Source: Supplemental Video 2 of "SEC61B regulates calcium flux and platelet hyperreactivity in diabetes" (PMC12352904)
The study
The authors compare platelets from people and mice with and without diabetes (DM), and study the SEC61 translocon, a protein channel in the endoplasmic reticulum membrane, and calcium handling. Anisomycin blocks the ribosome and is used here as a SEC61 inhibitor.

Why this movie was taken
It is the living-animal test of the drug. Mesenteric venules of mice are injured with a needle (needle in situ model) and filmed by differential interference contrast; there is no fluorescent marker. Four panels: left column non-DM mice (citrate vehicle-injected), right column DM mice (made hyperglycemic with streptozotocin, apparently C57BL/6J); top row drug vehicle, bottom row anisomycin (20 mg/kg into a vein, 1.5 to 2 h beforehand). An arrow labelled Flow, in the top left panel, points up. The printed clock runs from 00:00 to 03:59 (mins). Scale bar probably 50 µm, as in the matching figure. The picture is dimmed in the last frame, a video fade.

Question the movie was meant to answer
Does a platelet thrombus form at the injury, how does its size change over time, and does this differ with diabetes or anisomycin?

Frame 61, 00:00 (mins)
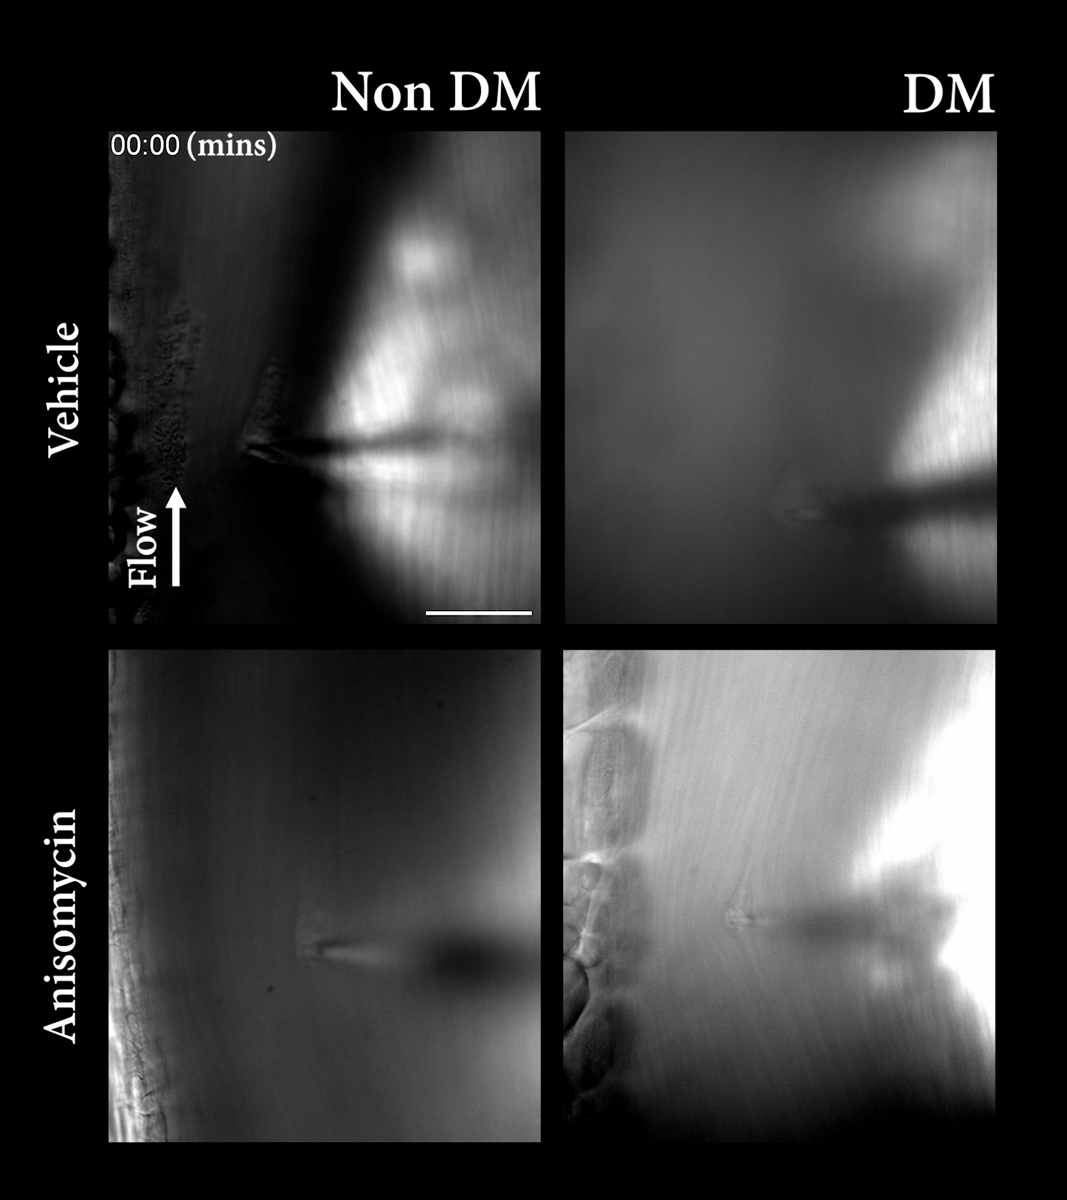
Blood is flowing through four mesenteric venules, each pierced by a fine needle whose tip sits in the lumen; fine streaks along the stream, probably fast-moving red cells, show that flow persists. Rounded cells beside the wall, clearest in the anisomycin-treated DM mouse, are probably mesenteric fat.

From other work on this model, the needle is the stimulus: platelets gather at the tip, where it disturbs the flow, rather than at the pierced wall. Over 95% of them stay P-selectin-negative, so they are barely activated, and they hold together through integrin αIIbβ3 (PMC5852038). A thrombus grows when recruitment outpaces loss to flow. Calcium signalling helps activate αIIbβ3, and SEC61 can leak ER calcium, a leak that anisomycin reduces in other cells (PMC9582130), so the experiment asks whether diabetes enlarges this response and anisomycin restrains it. The drug also blocks translation, so thrombus size alone cannot identify calcium leak as the cause.

At clock zero, all four needle tips already carry small deposits, probably early platelet aggregates. The non-DM vehicle deposit is most obvious, a granular wedge extending downstream by roughly 40 µm if the bar is 50 µm; the other three are smaller or fainter. Adhesion has therefore probably begun, but this starting difference does not yet reveal a diabetes or drug effect, particularly as the DM vehicle view is poorly focused.

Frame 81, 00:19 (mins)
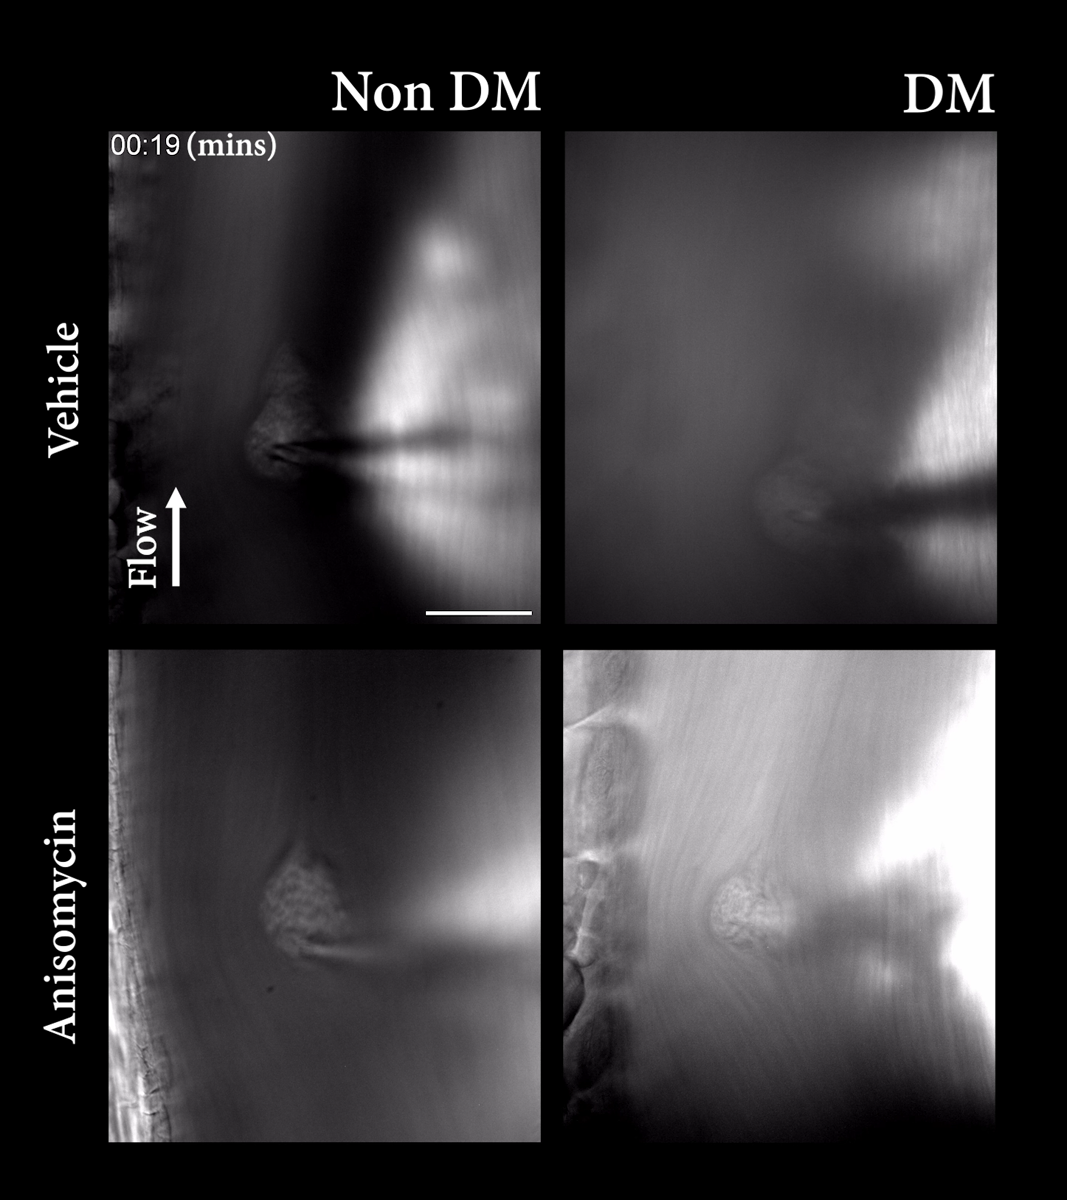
Platelets are now being recruited at all four needle tips faster than flow removes them, so each deposit has become a rounded or teardrop-shaped thrombus within 19 seconds. Growth is clear by 9 seconds. Both anisomycin thrombi are granular, as expected of packed platelets, and roughly 40 µm wide if the bar is 50 µm. The non-DM vehicle thrombus now wraps the upstream side of the needle tip as well as its sheltered downstream side, so platelets are probably being captured from oncoming blood. Streaks bend around the DM anisomycin thrombus, showing that blood still passes it.

This speed fits receptors already on the platelet surface. In this model, earlier work found that aspirin plus clopidogrel did not alter aggregation in diabetic mice (PMC5852038), so flow disturbance and αIIbβ3 bonds probably matter more than released ADP or thromboxane. Anisomycin has not blocked initial adhesion and aggregation, and the non-DM vehicle's early lead has gone: the treated non-DM thrombus now covers about the same area, near 1,500 µm², while the treated DM one covers about 800. Diabetes shows no clear enhancement yet, though the DM vehicle edge is blurred. The granular patch at the non-DM vehicle wall fades, but neighbouring wall cells blur too, so a focus shift could explain it.

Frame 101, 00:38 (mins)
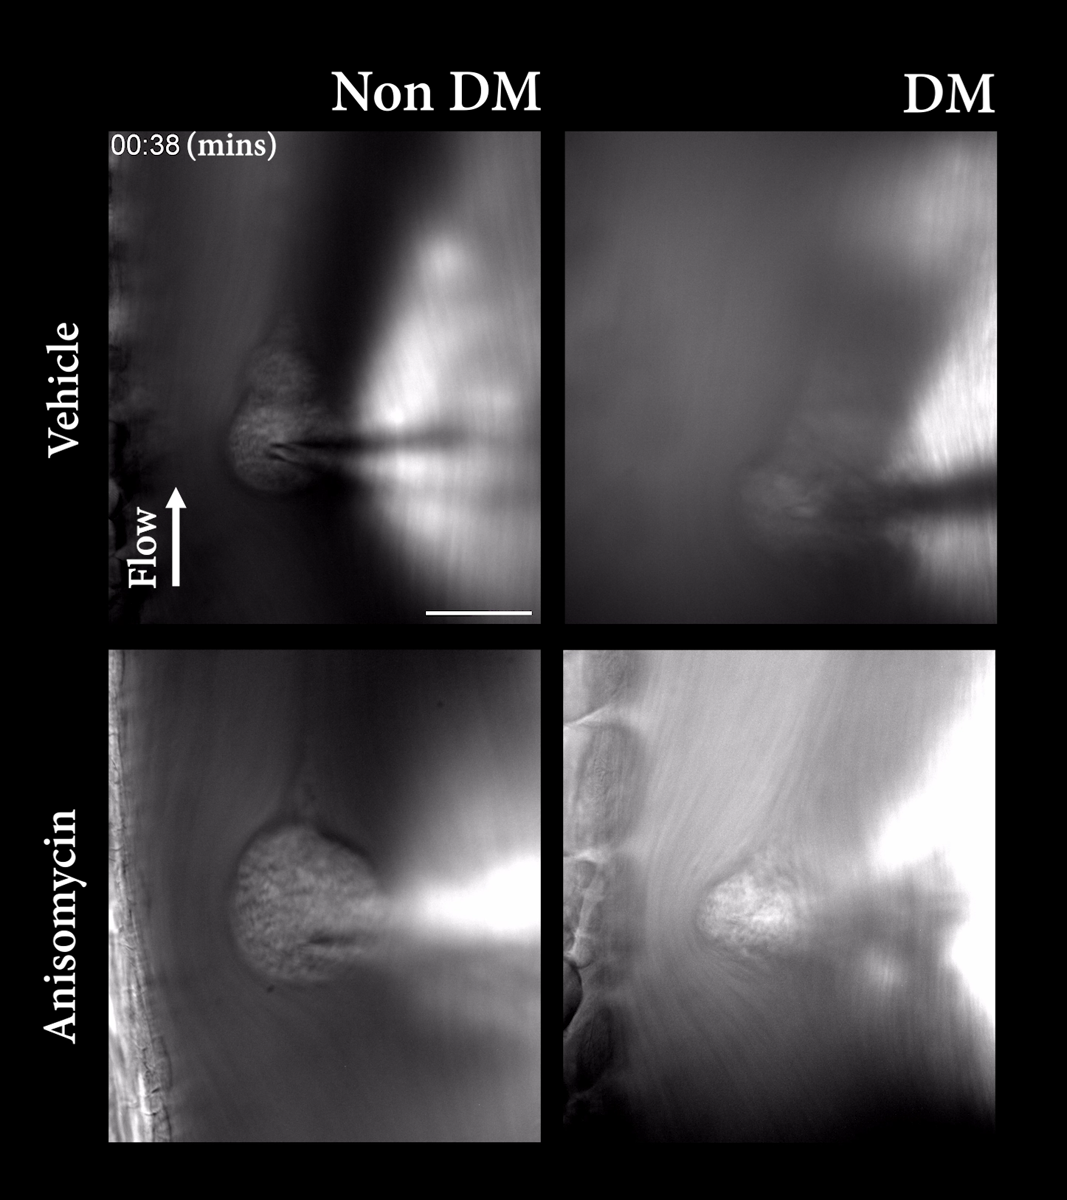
Recruitment still outpaces loss at all four needle tips, but the thrombi now grow at different rates. Platelets in the anisomycin-treated non-DM mouse build fastest: their thrombus widens from about 40 to 70 µm if the bar is 50 µm, rounds out and engulfs the needle tip. It grows on the upstream side too, so oncoming platelets are probably sticking directly, with a larger adhesive surface catching still more. A faint wisp trails from its downstream edge, perhaps loosely held platelets in the wake.

The non-DM vehicle thrombus thickens around the needle, and its early downstream wedge fills out into a distinct second lobe, where sheltered flow probably favours attachment. The DM vehicle thrombus also spreads along the needle and downstream, but its blurred edge prevents a fair measurement. The DM anisomycin thrombus lags, reaching about 50 µm, with streaks still bending around it.

Anisomycin therefore does not prevent rapid growth without diabetes. The lag fits restraint in diabetes, but differences in needle placement or local flow could also explain it.

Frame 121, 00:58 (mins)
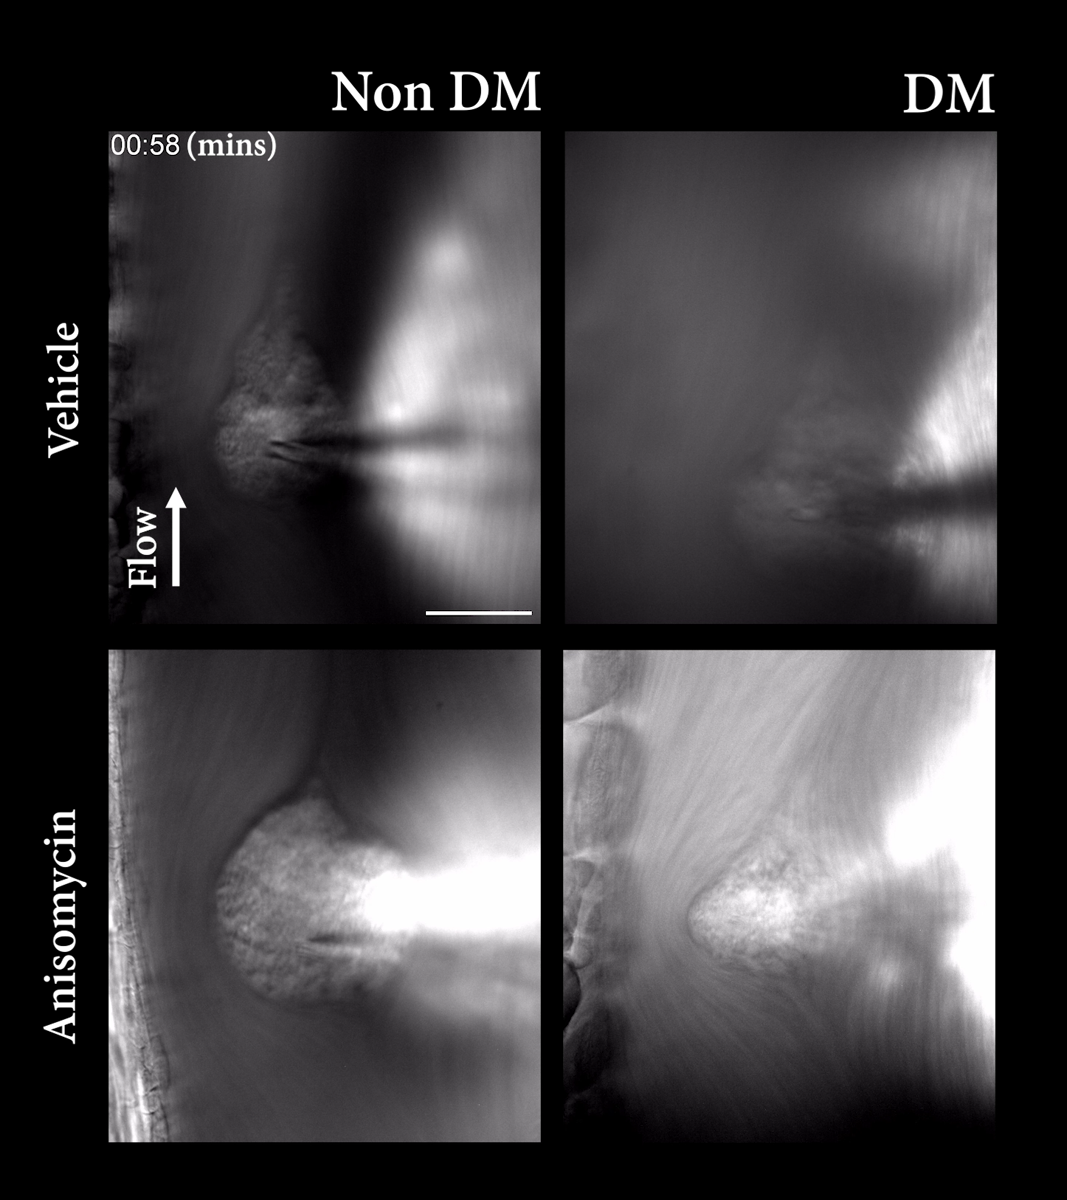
Platelets keep accumulating faster than flow strips them away, and growth now favours the downstream side. In the anisomycin-treated non-DM mouse, the faint wake beyond the thrombus fills by 0:48 into a granular, tapered cap; by 0:58 the mass is roughly 90 µm wide and 100 µm long if the bar is 50 µm. The earlier wisp was therefore probably an early stage of attachment rather than platelets being lost. Slower flow there may give new integrin bonds time to hold; in other systems, platelets entering such decelerating flow engage αIIbβ3 with calcium spikes (PMC6763557).

The non-DM vehicle's two lobes are merging into one broad, coarse-textured wedge, perhaps of looser platelets. The DM vehicle thrombus also extends downstream, still blurred. The DM anisomycin thrombus grows throughout, by more than half in area, adding a granular downstream cap by 0:48 and spreading back along the needle shaft to about 70 µm wide, while its stream-facing edge hardly moves and streaks curve around it.

It remains the smaller of the two treated thrombi, but it is accumulating slowly rather than arrested. Needle placement could still explain the gap.

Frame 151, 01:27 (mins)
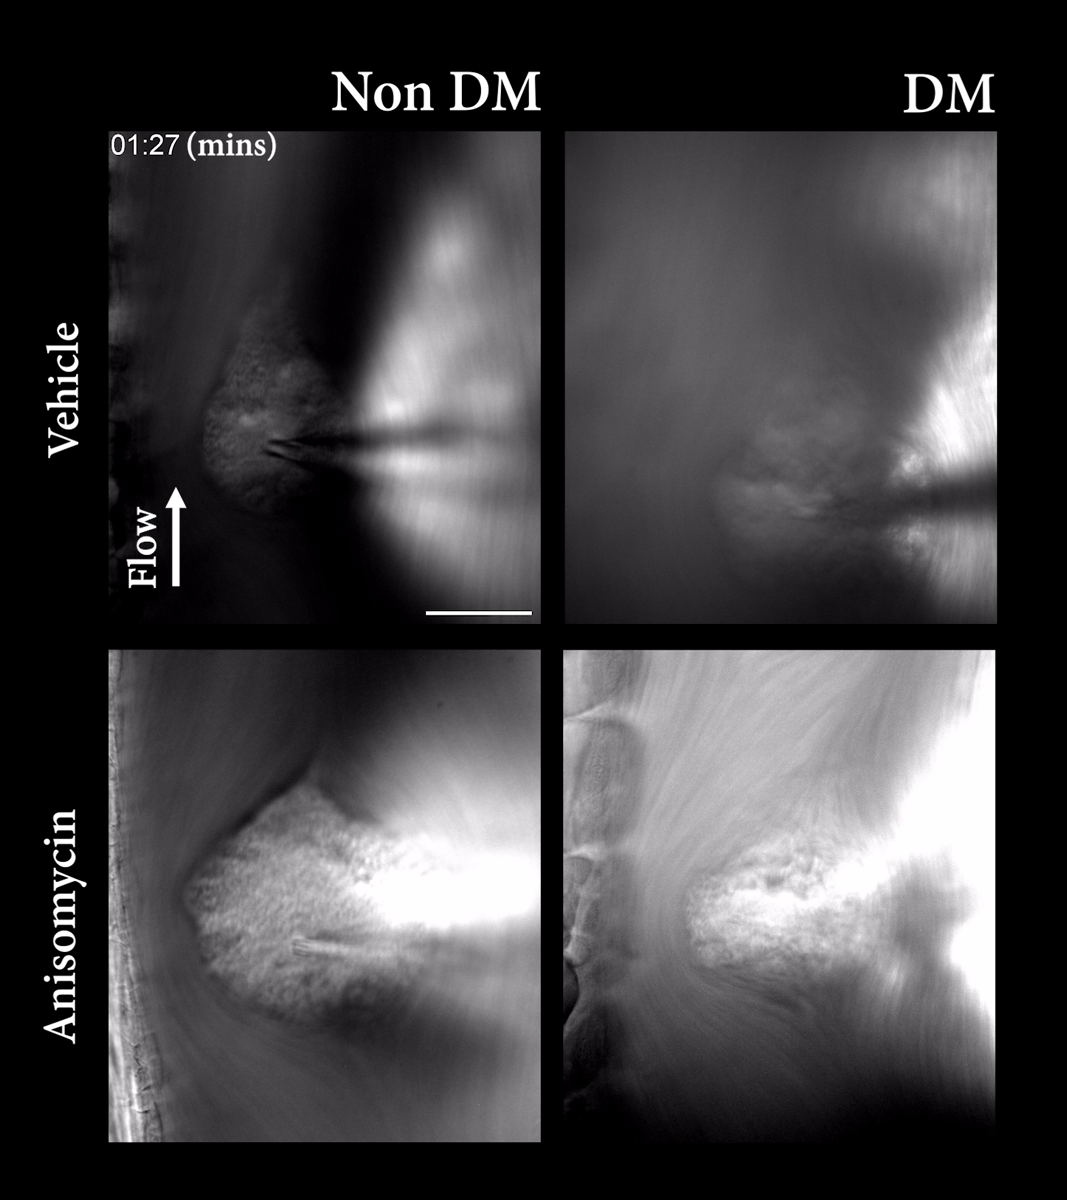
Platelets are still adding to all four thrombi, but growth is now reshaping them sideways more than lengthening them. In the anisomycin-treated non-DM mouse, the free edge pushes about 15 µm across the lumen if the bar is 50 µm, part of it after 1:17 as a pointed bulge. The channel to the opposite wall shrinks from about 40 to 25 µm. If flow holds up, shear there probably rises, favouring capture through von Willebrand factor but also testing new integrin bonds.

In the non-DM vehicle mouse, platelets fill the notch between lobes, leaving one smoother oval while the downstream tip fades; packing or loss of loose platelets could explain this, as could focus. The DM vehicle thrombus broadens, still blurred. In the treated DM mouse the free edge advances only about 5 µm, but platelets build back along the needle shaft, so the granular mass widens from about 70 to 90 µm and its area grows by nearly half, to roughly 4,000 µm²; glare obscures part of that side.

That is close to the non-DM vehicle thrombus, and the treated non-DM thrombus is more than twice as large. At this stage, then, the movie gives no clear sign that anisomycin restrains growth, with or without diabetes; only the blurred DM vehicle thrombus is somewhat larger than the treated DM one.

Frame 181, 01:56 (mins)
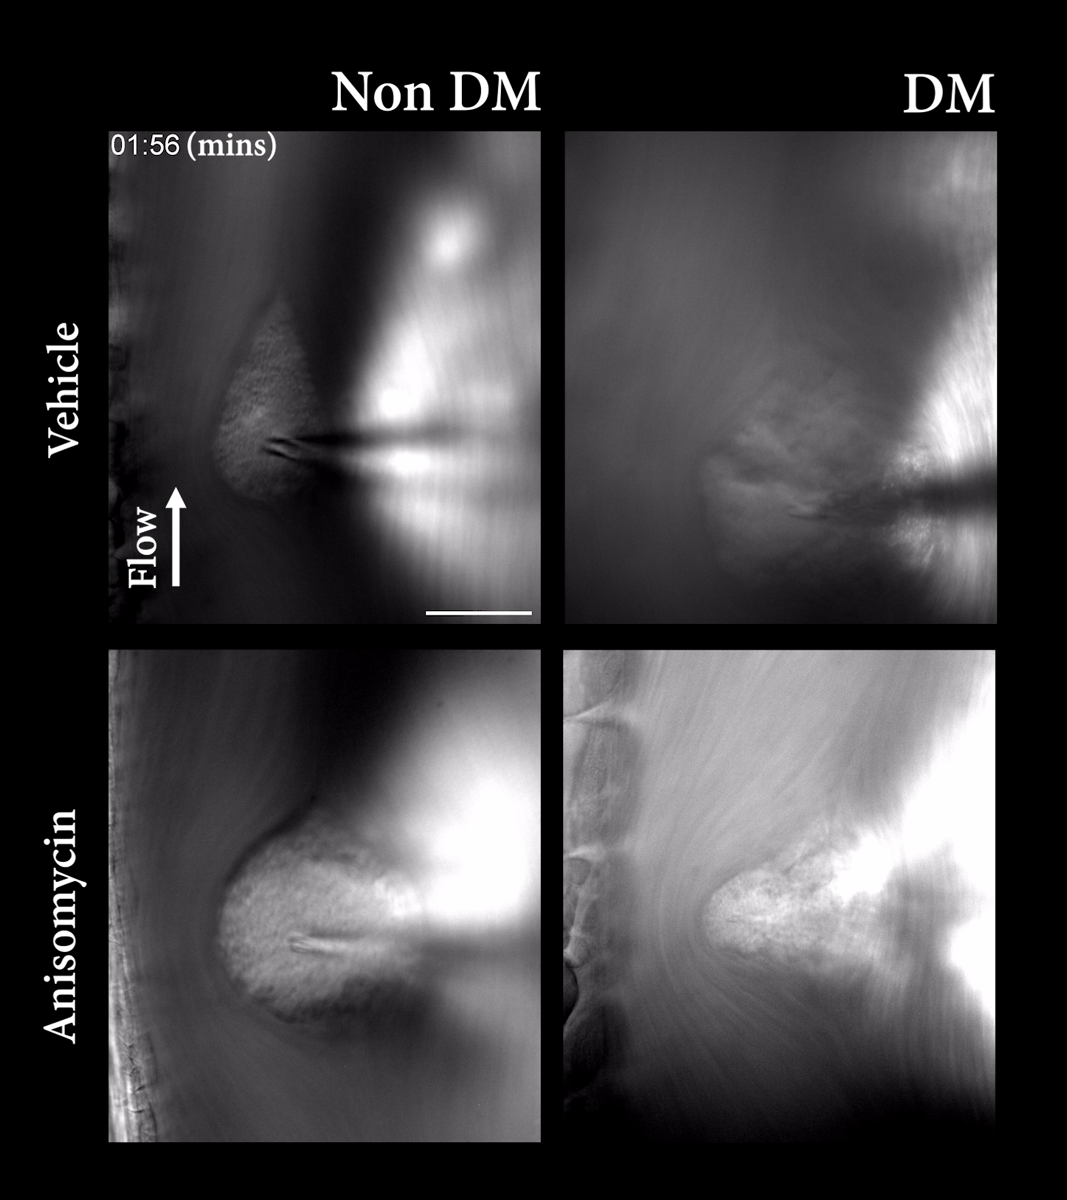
Loss now outweighs recruitment in three venules, while platelets in the DM vehicle mouse still build outward. In the anisomycin-treated non-DM mouse, the pointed bulge blunts into a downstream shoulder by 1:36, is gone by 1:46, and leaves a smooth dome. The free edge retreats about 15 µm if the bar is 50 µm, reopening the channel to roughly 40 µm. A whole outer layer vanishing within 10 seconds suggests that blood dragged weakly bonded outer platelets downstream and stripped them off, though no embolus is seen leaving.

The non-DM vehicle thrombus narrows into a sharp teardrop, and the DM anisomycin thrombus tapers to a cone, its edge retreating about 10 µm. In earlier work on this model, non-diabetic aggregates grew for about two minutes and then lost platelets from their outer shell (PMC5852038), which fits this timing. Contraction pulling through αIIbβ3 could also compact them, but it is less likely if most platelets are barely activated.

The DM vehicle thrombus advances about 5 µm into the stream and further downstream, the first hint that diabetes sustains growth, though blur limits this. Retreat with and without anisomycin in the non-DM mice means that the turn to net loss needs no drug.

